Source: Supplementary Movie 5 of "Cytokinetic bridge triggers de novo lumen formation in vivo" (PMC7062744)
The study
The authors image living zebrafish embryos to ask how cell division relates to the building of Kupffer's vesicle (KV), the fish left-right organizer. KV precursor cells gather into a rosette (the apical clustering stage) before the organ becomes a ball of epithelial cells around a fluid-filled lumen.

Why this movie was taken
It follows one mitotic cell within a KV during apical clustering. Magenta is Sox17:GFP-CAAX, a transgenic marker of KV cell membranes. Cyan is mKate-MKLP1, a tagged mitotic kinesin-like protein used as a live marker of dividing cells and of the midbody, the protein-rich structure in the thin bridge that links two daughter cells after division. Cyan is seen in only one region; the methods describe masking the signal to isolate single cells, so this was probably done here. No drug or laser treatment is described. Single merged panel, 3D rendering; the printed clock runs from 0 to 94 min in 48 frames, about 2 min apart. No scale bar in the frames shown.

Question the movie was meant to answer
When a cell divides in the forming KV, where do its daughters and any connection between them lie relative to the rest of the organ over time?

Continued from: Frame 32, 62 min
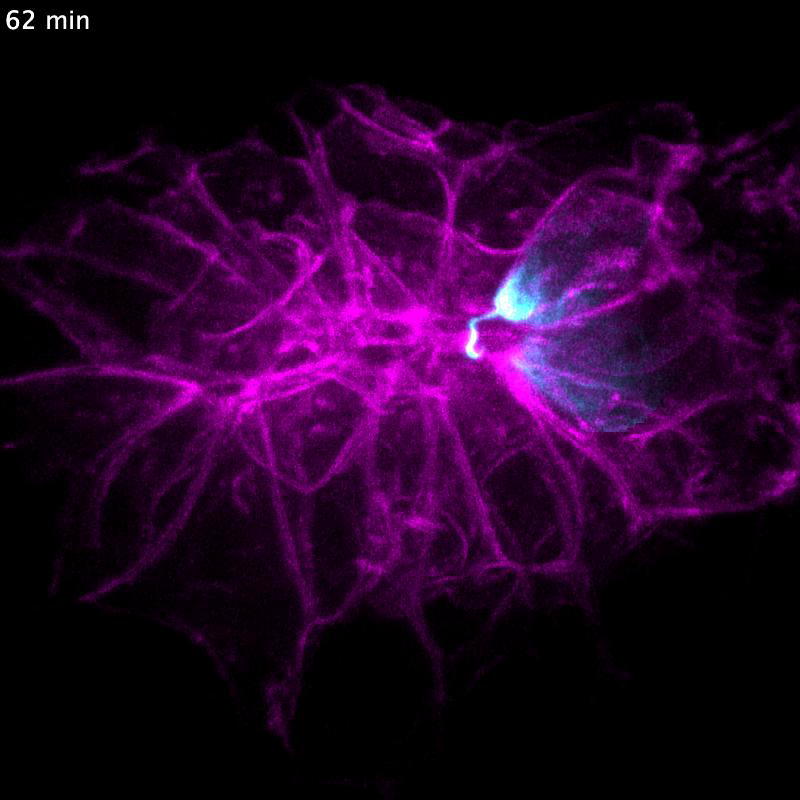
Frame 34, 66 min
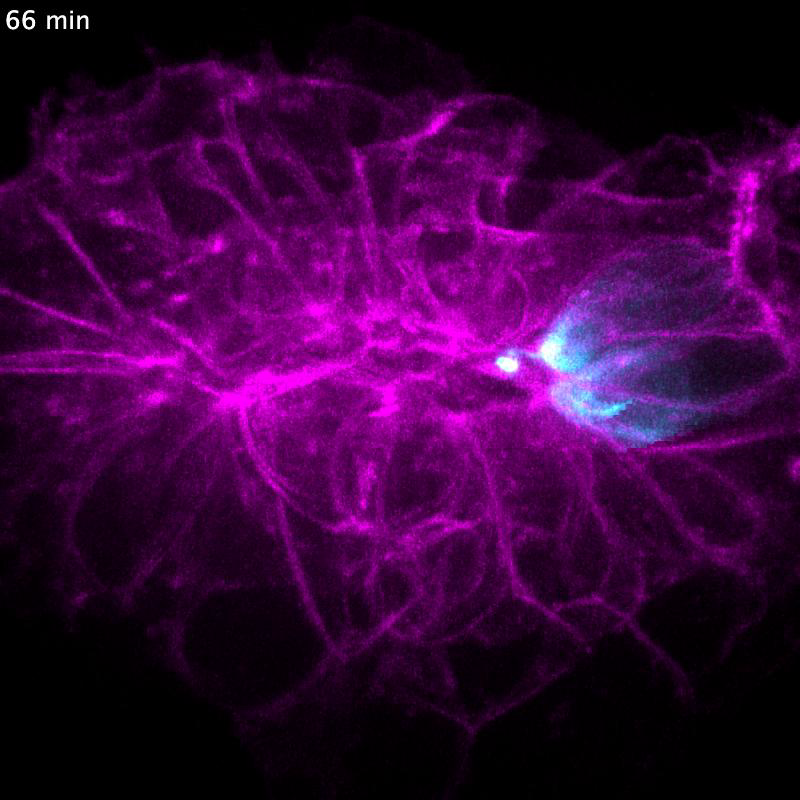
The bridge remnant is compacting into a midbody-like body at the organ's apical side. Its MKLP1 rod breaks into short beads and the thread dims by 64 min, and by 66 min one round, bright spot remains, joined to the near daughter's neck by only a faint strand. Remaining bridge microtubules are probably being dismantled while kinesin-6 stays in the dense midbody. The link to the near daughter persists, so release is not shown, and whether the sister is still connected remains unclear.

The daughters' tips lie close together behind the spot, but the view deepens abruptly at 64 min, so part of this approach could be a change of projection. Behind the tips, membranes still frame a dim wedge between the two flanks, consistent with a neighbouring cell lying between them. MKLP1 brightens in the sister's tapered end by 64 min, strengthening the idea that she is polarising as her sibling did; the sharp-edged streak inside her at 66 min may be partly a masking effect.

The spot sits where the hub's dark slit now reaches toward the daughters, between facing membrane bands. Apical surfaces are probably aligning along an elongated seam, still crossed by strands and without a clear lumen.

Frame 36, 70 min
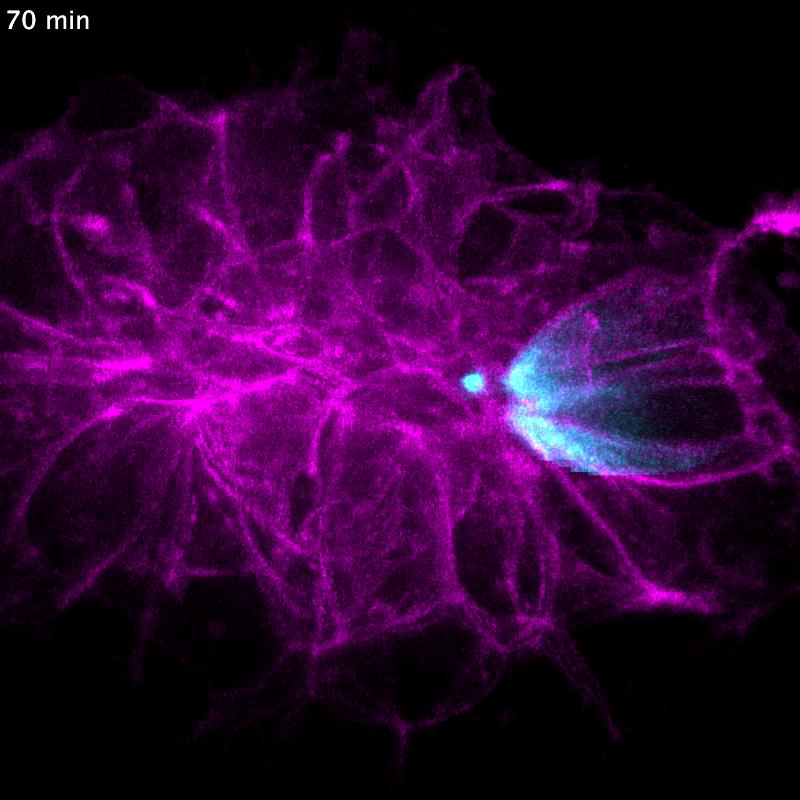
The midbody-like spot has lost its visible MKLP1 link to the near daughter, while the two sisters sit as matching wedges whose tips converge on the apical seam. The strand seen at 66 min is barely traceable at 68 min and gone by 70 min, leaving a compact round spot just off the daughters' tips. The spot keeps roughly the same distance from the near daughter's neck as the cluster drifts, so it is not floating away. Clearance of the last bridge microtubules on that side would explain this, and abscission may have followed, but membrane signal still fills the gap, so release remains unproven.

The sister's tip now sits almost level with her sibling's, and MKLP1 has brightened toward it until both apices look alike. This supports matched polarity, although the mask clips her outer flank. Behind the tips, two membranes bound a dim wedge between the sisters, so a neighbouring cell probably separates their flanks even though their tips are close.

The spot still lies at the daughters' end of the seam. The slit there fills in by 68 min and only a dim pocket shows at 70 min, so no lumen is established.

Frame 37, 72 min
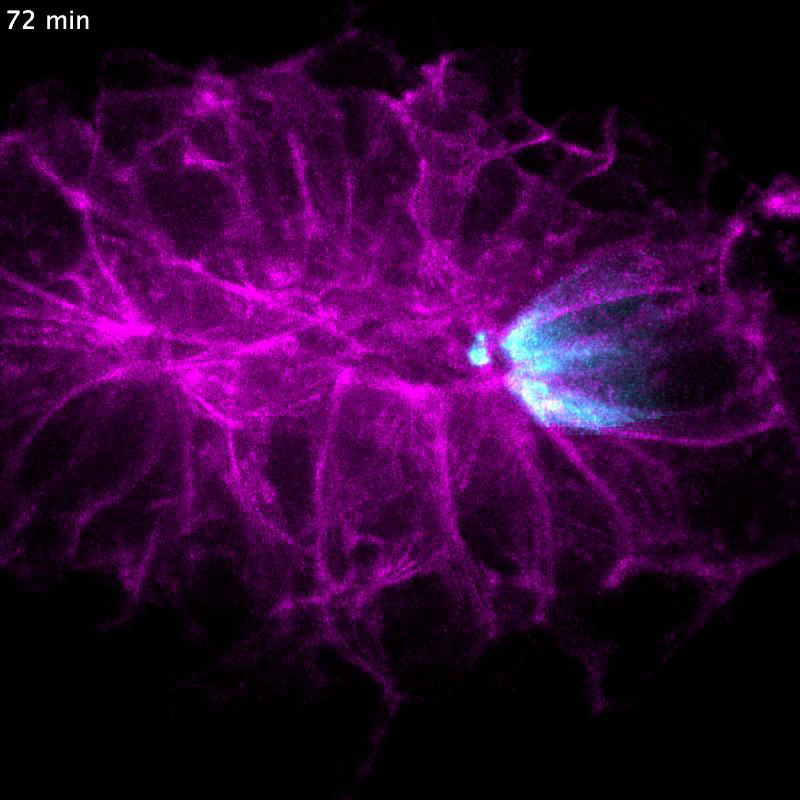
The daughters hold their places as paired wedges at the end of the apical seam, with the midbody-like spot still beside their tips. The whole cluster drifts, yet the spot travels with it and sits, if anything, slightly closer to the near daughter's tip. It therefore stays tethered or trapped at the apical surface, although no MKLP1 strand has reappeared.

The spot now has a smaller bead on one side. This could be a remnant that is fragmenting or unfolding, or simply an elongated midbody turned to show its length; one frame cannot decide. A small dark gap lies between it and the two tips, so the membrane signal that filled this space at 70 min is thinner. That is compatible with release, but does not prove it.

MKLP1 streaks converge on both apices, consistent with microtubules running along each wedge. The seam's dark slit is again clearer toward the spot, with neighbours' membranes meeting its edge nearly at right angles, as apposed apical surfaces would. It has come and gone before, so no lumen is established.

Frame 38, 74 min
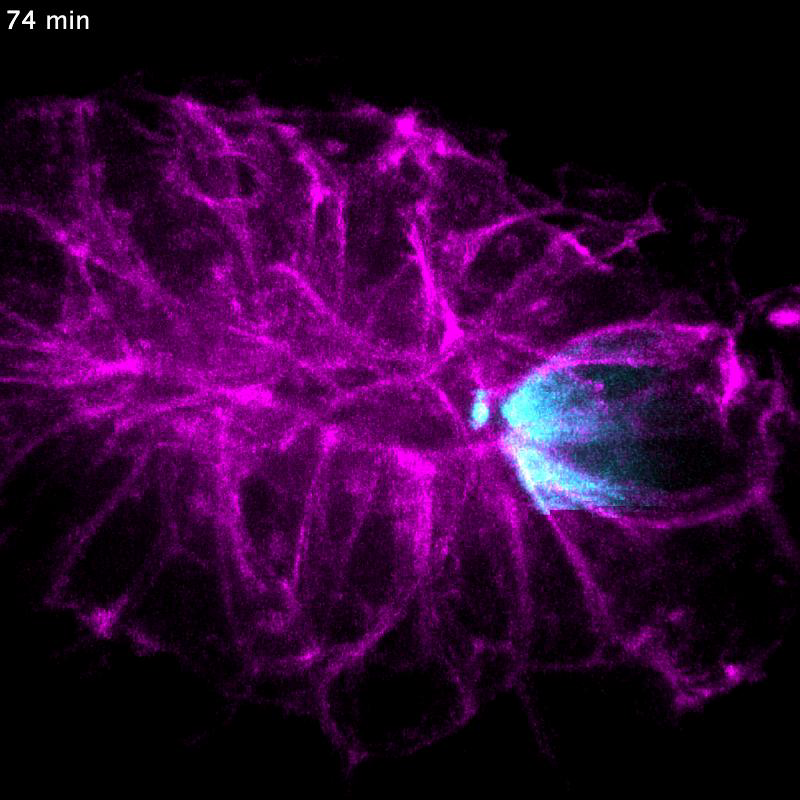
The midbody-like remnant stays beside the daughters' apices, and the apical seam next to it is opening a broader pocket. The remnant drifts with the whole cluster, and its gap from the tips barely changes. Its side bead now looks like the dim end of one elongated body, which favours an elongated midbody turning over one that is fragmenting. The dark gap persists without any MKLP1 link, still compatible with release but not proof of it.

Along the seam, the slit is now a wider, spindle-shaped pocket between two membrane bands. Facing apical surfaces are probably separating there, making it the best lumen candidate so far, though tilt of the cluster could expose more of it and earlier slits have closed. A fine membrane strand runs between pocket and remnant, so the remnant may not lie in the same space.

Both daughters keep MKLP1 concentrated at their apices, consistent with matched apical-basal polarity. The darker wedge between their bright flanks is probably the neighbouring cell between them rather than a nucleus of either daughter; their own nuclei are not resolved here.

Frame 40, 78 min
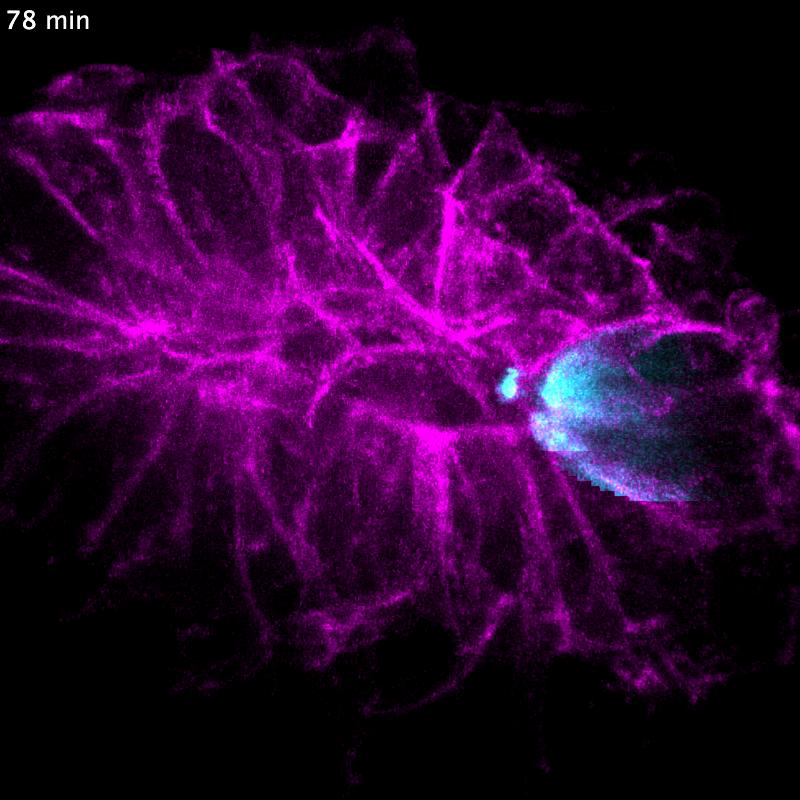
The apical seam is opening progressively beside the daughters. The pocket deepens through 76 min and by 78 min is a rounded, dome-shaped space, its upper membrane band arched away from the lower one. Three successive frames of growth make closure or flicker less likely, so facing apical surfaces are probably separating as a lumen begins; fluid entry is a plausible driver but is not visible here, and cluster tilt could still exaggerate the depth. A smaller gap lies farther along the seam, so opening may start at more than one site.

The midbody-like remnant stays at the daughters' end of the pocket, separated from it by a membrane strand that is now thicker. Its gap from the nearest daughter's tip widens slightly in each frame without any MKLP1 link, compatible with release but not proof. Its side bead persists.

The daughters' apices now show a notch between them. MKLP1 is dimmer in one tip, so "alike" no longer fits, though the stepped mask edge clips that cell.

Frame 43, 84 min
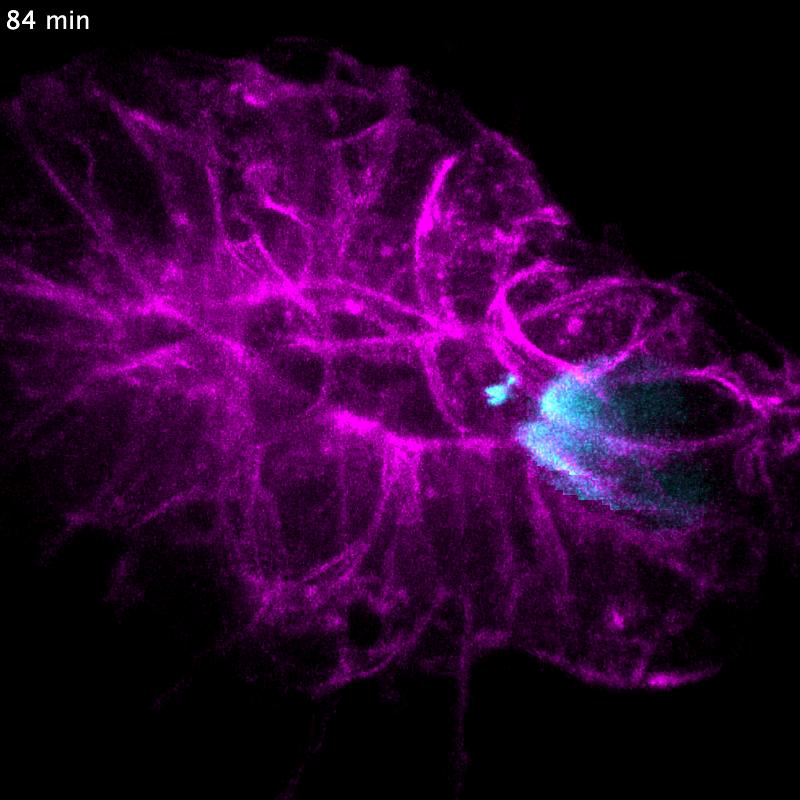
Kupffer's vesicle keeps open the pocket along its apical seam, which lengthens between two nearly parallel membrane bands. It persists through every frame since 78 min, so its dome shape was passing but the space is not, and it is now the strongest sign of a lumen. A smaller gap farther along has enlarged behind a thin membrane arc. The seam could be parting at several sites, but strands overlapping in projection could also divide one continuous space, and another view of the same division (the paper's Movie 6) shows a single cavity at about this time, which favours overlap.

At the daughters' end, the strand beside the pocket has resolved into a curved partition. The midbody-like remnant lies beyond it, in a dim space facing both daughters' tips. It stays elongated with its bead, but turns so the bead points toward the tips while its gap from the nearest tip roughly doubles between 76 and 84 min, without an MKLP1 link. This is compatible with a released or loosely held remnant, but thin membrane could still tether it.

The daughters remain wedges at the end of the seam with clearer membrane between them, and MKLP1 again marks both apices.

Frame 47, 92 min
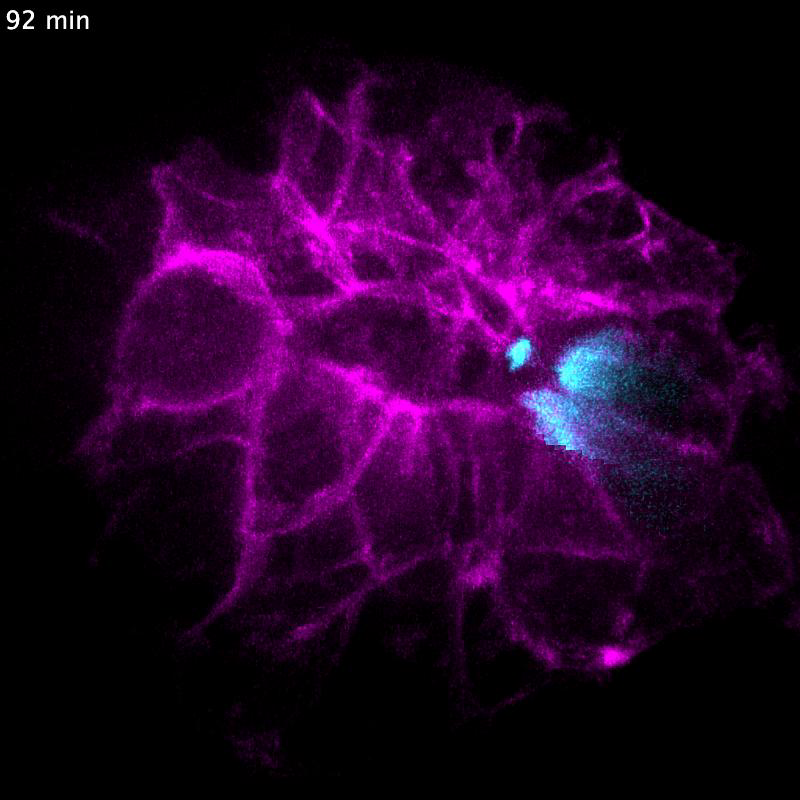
Kupffer's vesicle now shows a more continuous lumen that reaches the daughters' apices. By 86 min the curved partition no longer spans the pocket. Its lower end has left the opposite membrane band and converges on the midbody-like remnant, and the elongated space stays open through 92 min. Apical contacts could be parting there, but the single cavity seen in another view of the same division (the paper's Movie 6) suggests that shifting overlap explains much of this; smaller gaps remain behind arcs along one side.

So the remnant no longer appears to lie in a space of its own. It sits at the lumen's edge, where strands from the neighbours' band converge, and keeps nearly the same distance from the daughters' tips while turning. It may be held by those neighbouring membranes, but contact is unproven, as is abscission. The daughters stay together at the lumen's end, their MKLP1 concentrated apically.

At the seam's far end, a large smooth, round cell appears by 90 min and is sharp at 92 min, where the second focus had been. It could be rounding for division, but a change in the depth shown is equally plausible, and masking would hide its MKLP1.

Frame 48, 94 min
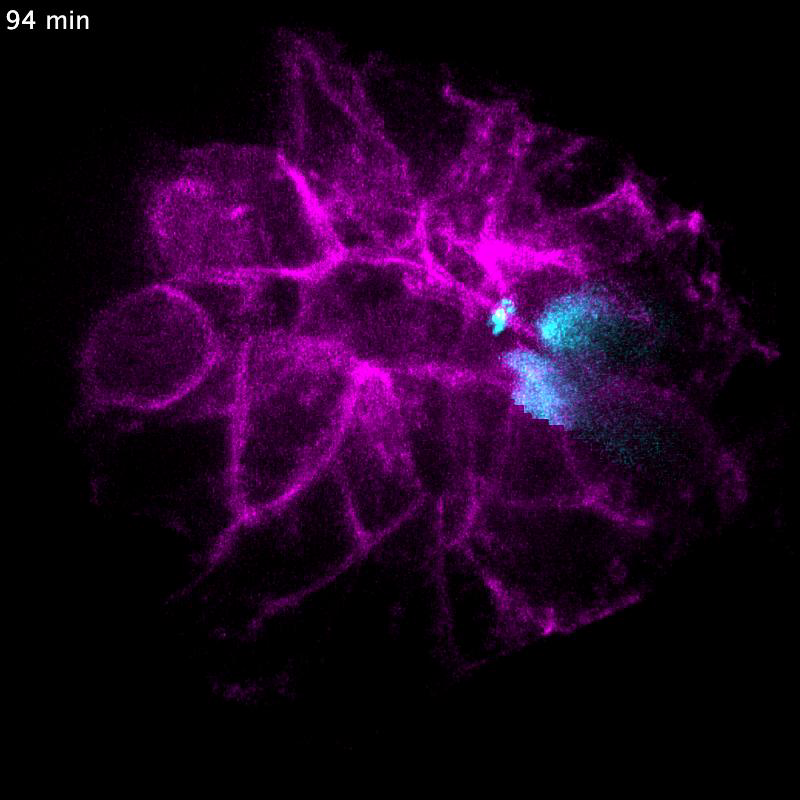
Kupffer's vesicle ends the movie with a more continuous lumen and the two daughters still at one end of it, their MKLP1-rich apices facing it. Fewer strands cross the elongated space by 94 min and its neighbours' upper membranes form a cleaner border, although the lumen is no wider and a small gap persists behind an arc. Apical contacts may have continued to part, though a change in the depth shown could also clear the view. The daughters' tips are separated by a dark cleft, and in another view of the same division (the paper's Movie 6) an MKLP1-negative cell lies between their bodies, so they share a neighbourhood rather than a full lateral contact.

The midbody-like remnant drifts with the cluster and keeps its distance from both tips. It is now lobed and overlaps the membrane strand from the neighbours' hub, while a faint membrane thread runs from it toward the cleft between the daughters. So it is probably held at the lumen's edge by membrane on both sides; lobing could mean turning or fragmenting, and abscission remains unproven.

The round cell looks smaller and lies farther from the lumen, with no furrow. This fits a shift in depth or position as well as mitotic rounding, so its division is not shown.

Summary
Kupffer's vesicle forms when Sox17-positive precursors gather their apical membranes into rosettes, which merge and part around a lumen. Here one precursor divided at the edge of the cluster during this process. MKLP1 moved from diffuse fibres (0 min) to the midzone (2 min), then to a narrow bridge by 6 min. By 20 min one daughter had become a wedge reaching the rosette, and one bridge end moved in with it; the sister stayed farther out, tethered by the bridge. MKLP1 dimmed at the sister's end of the bridge from 28 min and was nearly gone there by 38–40 min, and by 48 min the bridge had collapsed into a short stalk beside the apical hub. The sister closed in by 54 min, and by 70 min the two were wedges with neighbouring tips, probably with another cell between their flanks, beside a compact, midbody-like remnant. Meanwhile small rosettes gathered into a hub and then an elongated seam. A pocket opened there from 74 min, persisted, and became a more continuous, probable lumen by 92–94 min. This movie alone does not establish abscission.

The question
The movie answers this well for position. The daughters start at the cluster's edge and end close together, with narrow ends facing the shared apical seam (72, 94 min). Their bridge lies on the rosette-facing side from 6 min, one end reaches the rosette at 20–26 min, and the remnant sits between the daughters' tips and the hub (56 min), then at the edge of the probable lumen (94 min). So the connection points toward the place where the lumen later opens, as bridges and their microtubule bundles do in other work on this organ (PMC12148018). The movie does not show when the bridge is cut: losing MKLP1 is not losing membrane. The paper's Movie 6, which appears to show the same division in another view, is captioned as abscission with the midbody deposited in the lumen. One division, without an apical or lumen marker, cannot show that the bridge causes either daughter's placement or lumen opening.

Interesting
First, the daughters integrate in sequence: one reaches the rosette by 20 min, the sister roughly half an hour later, and they probably end with another cell between them. The bridge might tether the latecomer until she builds her own apical end. The delay is clear, tethering only plausible. The paper's Movie 7 reports that ablating a bridge at the clustering stage prevents lumen opening for over 200 min; scoring the sister's position after such cuts at 20–26 min, with control cuts beside the bridge, would test tethering.

Second, MKLP1 leaves the sister's end first, and the remnant stays linked to the near daughter until about 68 min. This suggests one-sided bridge disassembly, and the gap's presence in Movie 6 makes masking an unlikely cause. Imaging microtubules and ESCRT-III, plus a photoactivated cytoplasmic dye to test exchange between daughters, would separate microtubule loss from abscission.

Third, MKLP1 becomes concentrated at both daughters' apices long after furrowing, with streaks along each wedge at 72 min. It could mark apically focused microtubules, perhaps a route for cargo or for the cilia that these cells build internally and move to the forming apical membrane (PMC10212091). The enrichment is clear, but overexpression could cause it. Endogenous tagging with microtubule, centrosome and Rab11 markers would test this.

